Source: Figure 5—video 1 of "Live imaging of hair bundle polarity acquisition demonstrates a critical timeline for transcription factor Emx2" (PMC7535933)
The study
The authors live-image centrioles in hair cells of cultured embryonic mouse utricles (a balance organ of the inner ear) to follow how hair bundle orientation is set up, and test what the transcription factor Emx2 does in it. The mother centriole forms the base of the kinocilium; the daughter centriole is its partner.

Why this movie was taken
Medial hair cells normally lack Emx2. An E13.5 CAG:GFP-Centrin2 explant was infected with AAV2.7m8-CAG-Emx2-P2A-tdTomato; imaging began about 24 h after infection. Two medial cells, Md HC8 and Md HC9, are shown, apparently one after the other, with the clock restarting (inferred from the frame count). Left: apical view; green, GFP-labelled centrioles of all cells; magenta, tdTomato made from the same construct as Emx2. Right: reconstruction; yellow sphere, mother centriole; red sphere, daughter centriole; magenta, tdTomato in the cell. A, anterior; M, medial. White arrow, toward lateral utricle; yellow arrow, toward medial. Frames 10 min apart; clock in h:min, to 25:20; playback 7 frames/s. Scale bar 3 µm.

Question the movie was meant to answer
How are the two centrioles positioned relative to each other and to the cell over time in infected medial hair cells, and how does this relate to the tdTomato signal?

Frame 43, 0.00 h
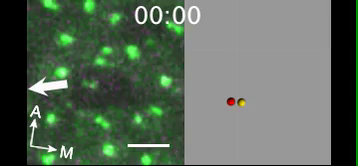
The system is a developing sensory epithelium, in which each hair cell sets the direction of its future hair bundle by moving its centrioles across the apical surface. The mother centriole anchors the kinocilium, so the side it settles on becomes the side toward which the bundle points, and thus the direction of deflection that excites the mature cell. From other work, medial utricular hair cells lack Emx2 and normally orient laterally, while lateral cells express Emx2 and orient medially. The experiment asks whether supplying Emx2 to a medial cell redirects its centrioles. P2A makes Emx2 and tdTomato separate proteins from one transcript, so tdTomato reports that the construct is being expressed, though its maturation makes it an imperfect clock for Emx2 activity.

At the start, the cell's GFP-Centrin2-labelled centrioles form a dim, closely spaced pair, under 1 µm apart, with the daughter lateral to the mother. The pair lies toward the lateral end of a darker area that is probably the cell's apical surface; if so, the cell already has the lateral bias expected without Emx2. The reconstruction shows no tdTomato, and the apical view has only scattered speckle, so transgene expression is still below detection about 24 h after infection. Brighter neighbouring pairs belong to other cells, whose types cannot be told here.

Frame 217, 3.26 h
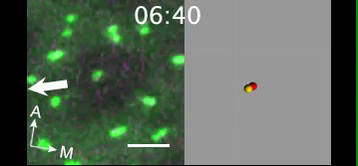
The hair cell keeps its centrioles on the lateral side of its apical surface, but the daughter wanders around the mother. By the on-screen clock, 6 h 40 min have passed. The daughter stays on the mother's lateral side through 3:40, shifting between posterior and anterior of her. From 3:50 the daughter circles more widely: she lies mainly posterior, crosses briefly to the mother's medial side around 4:40–4:50, returns to posterolateral by 5:10, and is medial again from 6:00 to 6:40, ending just anteromedial and almost overlapping the mother. None of these medial visits lasts an hour, so they are not yet a reversal. Such swings suggest a loosely tethered daughter moved by microtubule forces, though depth differences also shorten the apparent spacing. The same study's medial cells without added Emx2 also show brief medial visits early on.

The darker area, probably the apical surface, has become rounder and broader, consistent with a maturing hair cell. The pair remains lateral to its centre, perhaps slightly less far out than at the start. tdTomato is still absent from the reconstruction, with only speckle apically, so this wandering cannot be attributed to Emx2.

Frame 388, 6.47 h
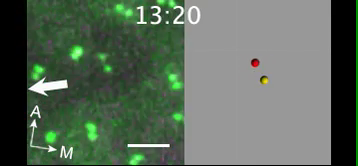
The hair cell still shows no medial reversal. Its daughter centriole is back on the lateral side of the mother at 6:50, ten minutes after its last medial position, so the medial visit was a brief swing. The daughter then stays mostly lateral until 9:40, with near-overlaps at 7:20–7:40 and 8:40. She lies almost on top of the mother at 9:50, emerges anterior at 10:00, and stays anterior to anterolateral through 13:20. The apparent spacing fluctuates, from about 0.3 µm when the two nearly overlap to about 1 µm at the end. This probably reflects a loose tether that lets microtubule forces act on each centriole separately, although tilt of the pair in depth could also change it.

The pair as a whole remains lateral to the centre of the darker, presumed apical area, though that area's edges are too diffuse to rule out a small shift. The displacement across the field is shared by neighbouring cells, so it is mostly tissue drift. tdTomato remains absent from the reconstruction, so the cell still keeps a medial cell's lateral bias, with no detectable sign that the Emx2 construct is being expressed.

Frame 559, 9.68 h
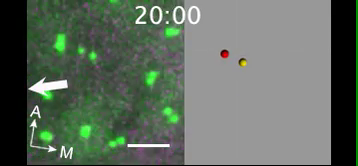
The hair cell's centriole pair settles into the lateral arrangement expected of a medial cell without Emx2. The daughter is already lateral to anterolateral at 13:30, closes almost onto the mother at 14:30, and is lateral again by 14:40. She stays there through 20:00, shifting only slightly anterior or posterior and ending lateral and a little anterior, about 1 µm away. Earlier swings took her through posterior, medial and anterior positions, so her angular range has narrowed. The pair also opens wider than before, to about 1.2 µm at its widest. Probably a more consistently polarized microtubule or motor pull now acts on the daughter, with the mother remaining on the medial side of the pair.

The mother shows no lasting medial displacement: her distance from the nearest lateral neighbour's centrioles widens, then returns to about 2.5 µm, although that neighbour's centrioles can move too. The cell's apical edges are too indistinct to measure the pair's exact eccentricity.

A faint patch of tdTomato is reconstructed at 19:50 and gone again at 20:00, so the signal is probably just reaching detection. The apical speckle strengthens over the tissue as a whole, and the formerly darker cell has come nearly level with its surroundings, which fits slow accumulation but is weak evidence alone. Any Emx2 present has not visibly overridden the lateral bias.

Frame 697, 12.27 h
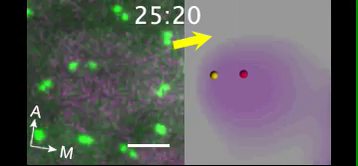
The infected medial hair cell now reverses its centriole pair, as tdTomato becomes detectable. After its one faint appearance at 19:50, tdTomato is reconstructed again from 20:30, while the daughter is still lateral to the mother. The pair closes up by 21:40 and stays nearly overlapped to 22:40, within about 0.3 µm. The daughter is then posterior at 22:50, posteromedial at 23:00 and clearly medial from 23:20 to 25:20, as the spacing grows to about 1.8 µm near 24:50 and ends at about 1.4 µm. Unlike the brief medial visits before 6:40, this reversal persists and widens. Two similar spots could be exchanged during an overlap, but the centriole followed as the mother is the brighter one before and after it, which supports a real crossing.

Both centrioles seem to contribute: relative to nearby cells, the daughter shifts medially and the mother laterally. The mother ends near the lateral side of the tdTomato signal, so the future kinocilium base has not yet relocated medially. Emx2 probably redirects microtubule or motor forces, with the daughter being the first to reach the medial side.

The reconstructed tdTomato flickers off at 21:10–21:30, 21:50 and 22:40, probably because it is near the detection threshold, then strengthens to 25:20. Emx2 may have acted before its reporter became visible; timing in one cell supports, but cannot prove, causation.

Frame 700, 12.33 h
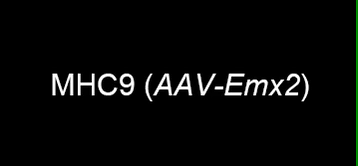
The record of the first hair cell ends at 25:20, with its daughter centriole medial, its mother centriole still near the lateral side of the tdTomato signal, and tdTomato present. No tissue is visible now: a title card introduces the second infected medial cell, MHC9, so no biological change can be read from this interval. Whether the first cell's mother centriole, the base of the future kinocilium, later followed the daughter medially remains unknown.

MHC9 offers a second test of the same idea. If Emx2 redirects the forces on the centrioles, its daughter should also move to the mother's medial side and stay there around or after tdTomato appearance, whereas a reversal well before it would leave the timing less informative, since the reporter can lag behind Emx2. Two cells agreeing would make chance swinging less likely, but would still not replace a control without Emx2.

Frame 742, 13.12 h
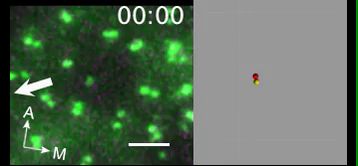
The second medial hair cell, Md HC9, begins with its centrioles already off-centre toward the lateral side, as expected for a medial cell not yet visibly affected by Emx2. The clock restarts at 0:00, so this is a new record and not a later stage of the first cell. The dim GFP-Centrin2 pair sits near the lateral edge of a darker area, probably the hair cell's apical surface. The first cell showed the same dim pair in a dark area.

The daughter lies mainly anterior to the mother and only slightly lateral, so close that they nearly merge apically. The first cell began with a clearly lateral daughter, but its daughter later swung widely, so this single position probably captures one moment of a mobile pair, and overlap in depth may hide some separation.

No tdTomato is reconstructed, and the sparse apical speckle is not clear expression. This gives a pre-reporter baseline, although undetected Emx2 could already be present.

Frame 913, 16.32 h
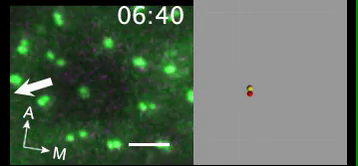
The second hair cell's daughter centriole moves around the mother without settling on either side, so there is no stable reversal yet. She starts mainly anterior, swings anteromedial by 2:10, passes posterior to the lateral side by 2:40, and lies anterolateral at 3:50, where the pair is at its widest, about 0.8 µm. She is anterior again at 4:20, briefly medial at 4:30–4:40, nearly stacked on the mother around 4:50–5:30, lateral at 5:40–5:50, and posterior by 6:40. This supports the loose, mobile pair inferred at the start. Probably fluctuating microtubule forces act on a flexible link, though tilt in depth could also alter the apparent spacing.

The brief medial swings come with no tdTomato reconstructed in the cell, so, as in the first cell, a passing medial position cannot be taken as an Emx2 response. The apical speckle remains sparse.

The dark, presumed apical area becomes broader and rounder, consistent with hair cell maturation. The pair stays lateral to its centre but looks less close to the edge, probably because the surface has expanded around it, since its spacing from the nearest lateral neighbour hardly changes.

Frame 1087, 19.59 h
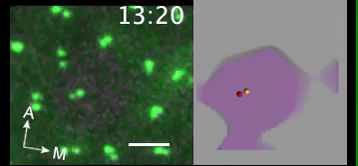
The second hair cell begins to express the construct at detectable levels, just after its daughter centriole has made its longest medial visit so far. The daughter lies posterolateral to the mother at 7:50, where the pair is widest, about 1 µm, and lateral at 8:50–10:10. From 10:40 to about 12:00 she is mostly posteromedial, about 0.9 µm from the mother at 11:40. She closes in posteriorly at 12:10, then is back on the posterolateral side from 12:30 to 13:20. The visit lasts over an hour but does not hold, so it may be more of the wandering seen earlier, or an early, unstable Emx2 effect before the reporter is visible. The mother's distance from the nearest lateral neighbour's centrioles changes little.

tdTomato is absent from the reconstruction at 12:10, first appears at 12:20, and fills a broad area around the pair by 13:20. In the apical view, the dark area's signal climbs slowly from about 8:00, matches its surroundings by about 11:00 and exceeds them after 12:00. The abrupt appearance therefore probably marks a slowly accumulating protein crossing the detection threshold, so Emx2 could already have been present. The signal's irregular outline may not match the apical surface. With the daughter lateral again at 13:20, reporter onset precedes any lasting reversal here, as in the first cell.

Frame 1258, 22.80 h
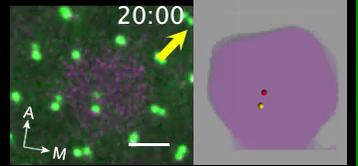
The second hair cell loses the lateral placement of its daughter centriole while tdTomato stays on and becomes clearer over the cell, so Emx2 may now be weakening the lateral bias. The daughter lies posterior and slightly lateral to the mother at 14:20, makes a momentary medial step at 15:10, is lateral again at 15:30, and leans to the medial side, about 0.6 µm away, around 16:00. From 16:30 to 18:40 she almost coincides with the mother, with any visible offset mostly medial. She emerges anterior and slightly medial at 18:50, drifts anterolateral around 19:20–19:30, and by 20:00 lies about 1 µm away, mainly anterior. The yellow arrow marks a medial turn, but the daughter's medial component is still small.

The pair's closing and reopening on a different side resembles the first cell's reversal, and probably reflects a shifting balance of microtubule or motor forces, although depth could account for some of the overlap. The brighter centriole is the one followed as the mother before and after the overlap, so an exchange of identities is unlikely. As the pair reopens, the mother shifts about 1 µm posteriorly within the tdTomato area but not medially, so the two separate in opposite directions. The change follows reporter onset by several hours, but this cell made anterior and medial swings before tdTomato, so only persistence would make this a reversal.

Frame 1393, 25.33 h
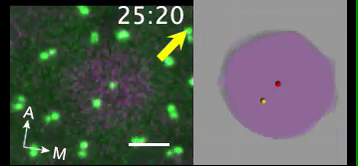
The second hair cell now holds its daughter centriole mostly on the mother's medial side, so the turn that was tentative at 20:00 has become a sustained reversal. The daughter is anteromedial from 20:30, about 2 µm away at her farthest near 22:00, directly medial at 22:20–22:40, and directly anterior at 22:50–23:00. She then stays anteromedial to 25:20, and in this period does not return to the lateral side beyond a slight, momentary offset at 20:20. The spacing varies but ends at about 1.7 µm, wider than before tdTomato onset. She finishes near the middle of the tdTomato signal, while the mother stays about 1 µm lateral and 1 µm posterior of that middle, about 3.4 µm from the nearest lateral neighbour's centrioles.

As in the first cell, then, the daughter reverses after the reporter appears and the kinocilium base has not visibly followed. Emx2 probably biases microtubule or motor forces that act first on the more mobile daughter. Neighbouring pairs also swing, so persistence is the telling feature. The first medial lean came about 3.5 h after reporter onset and the sustained one about 8 h after, against about 3 h in the first cell; this movie has no cell without Emx2 to establish cause. Whether the mother later moves medially is not shown.

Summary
A hair cell sets its bundle's direction by positioning its centrioles on the apical surface, with the mother founding the kinocilium. Times are from the on-screen clock. Both medial hair cells began without reconstructed tdTomato and with their centrioles toward the presumed lateral side, as expected without Emx2.

In Md HC8, the daughter wandered around the mother, with brief medial visits between 3:50 and 6:40, was lateral or anterior afterwards, and stayed lateral from 13:30 to 20:00. tdTomato flickered on at 19:50 and again from 20:30. The pair nearly overlapped at 21:40–22:40, and the daughter was medial from about 23:00 to 25:20.

In Md HC9, the daughter also wandered, with brief medial swings and one posteromedial visit of over an hour (10:40 to about 12:00). tdTomato appeared at 12:20, and she was posterolateral at 13:20. The pair nearly coincided at 16:30–18:40. She then emerged anterior and was mostly anteromedial from 20:30 to 25:20.

In both cells the mother remained lateral of the middle of the tdTomato signal. Emx2 probably redirects microtubule or motor forces, with the daughter reaching the medial side first.

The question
The movie answers this largely. Before detectable tdTomato, the pair was laterally biased and the daughter mobile. Her medial visits were temporary, and she was on the mother's lateral side shortly after onset (Md HC8, 21:00; Md HC9, 13:20). After tdTomato appeared, the daughter moved medially and stayed mostly there to the end (Md HC8, about 23:00–25:20; Md HC9, 20:30–25:20), while the mother remained lateral. Lasting reversal followed reporter onset in both cells, by about 3 h and about 8 h. The mother is the brighter centriole before and after each overlap, so swapped identities are unlikely to explain the reversals.

Cause is not settled by two cells. In the study's companion movie of medial cells with tdTomato but no added Emx2, the daughter also visits the medial side early, then remains almost entirely on the lateral side for most of a 40 h record. That makes a late, lasting medial position unlikely to be normal wandering. Those cells were not infected, however, tdTomato can lag behind Emx2, and final mother position is not shown. In fixed tissue, Emx2 supplied to medial hair cells reverses their bundles, but less effectively when supplied late (PMC5388538).

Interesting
1. The pair closed to near-overlap before reopening on the medial side in both cells. This could mean the daughter crosses close to the mother as the lateral pull weakens. Confidence is moderate, because depth can mimic overlap and the pair also closed at times without reversing. Faster three-dimensional tracking, with microtubules labelled, would test it.

2. The pair opened wider than before, to about 1.8–2 µm, ending at about 1.4 µm in Md HC8 and 1.7 µm in Md HC9, and the mother shifted laterally or posteriorly as the daughter went medially or anteriorly. The two may be pushed or pulled apart, or the link between them may loosen. I am fairly confident of the widening but not of its cause. Maturation alone seems less likely, since the companion control cells show no steady widening from about 10 to 40 h. Linker labelling or laser cutting of microtubules would help separate the alternatives.

3. The delay from tdTomato to lasting reversal differed between the cells, and Md HC9 made a long medial visit just before its reporter became visible. Reversal may need a threshold Emx2 dose, with unstable medial visits below it, or may depend on cell maturity. Confidence is low with two cells and a lagging reporter. Emx2 could be tagged directly or switched on at chosen times, and the delay compared with dose and age across many cells.

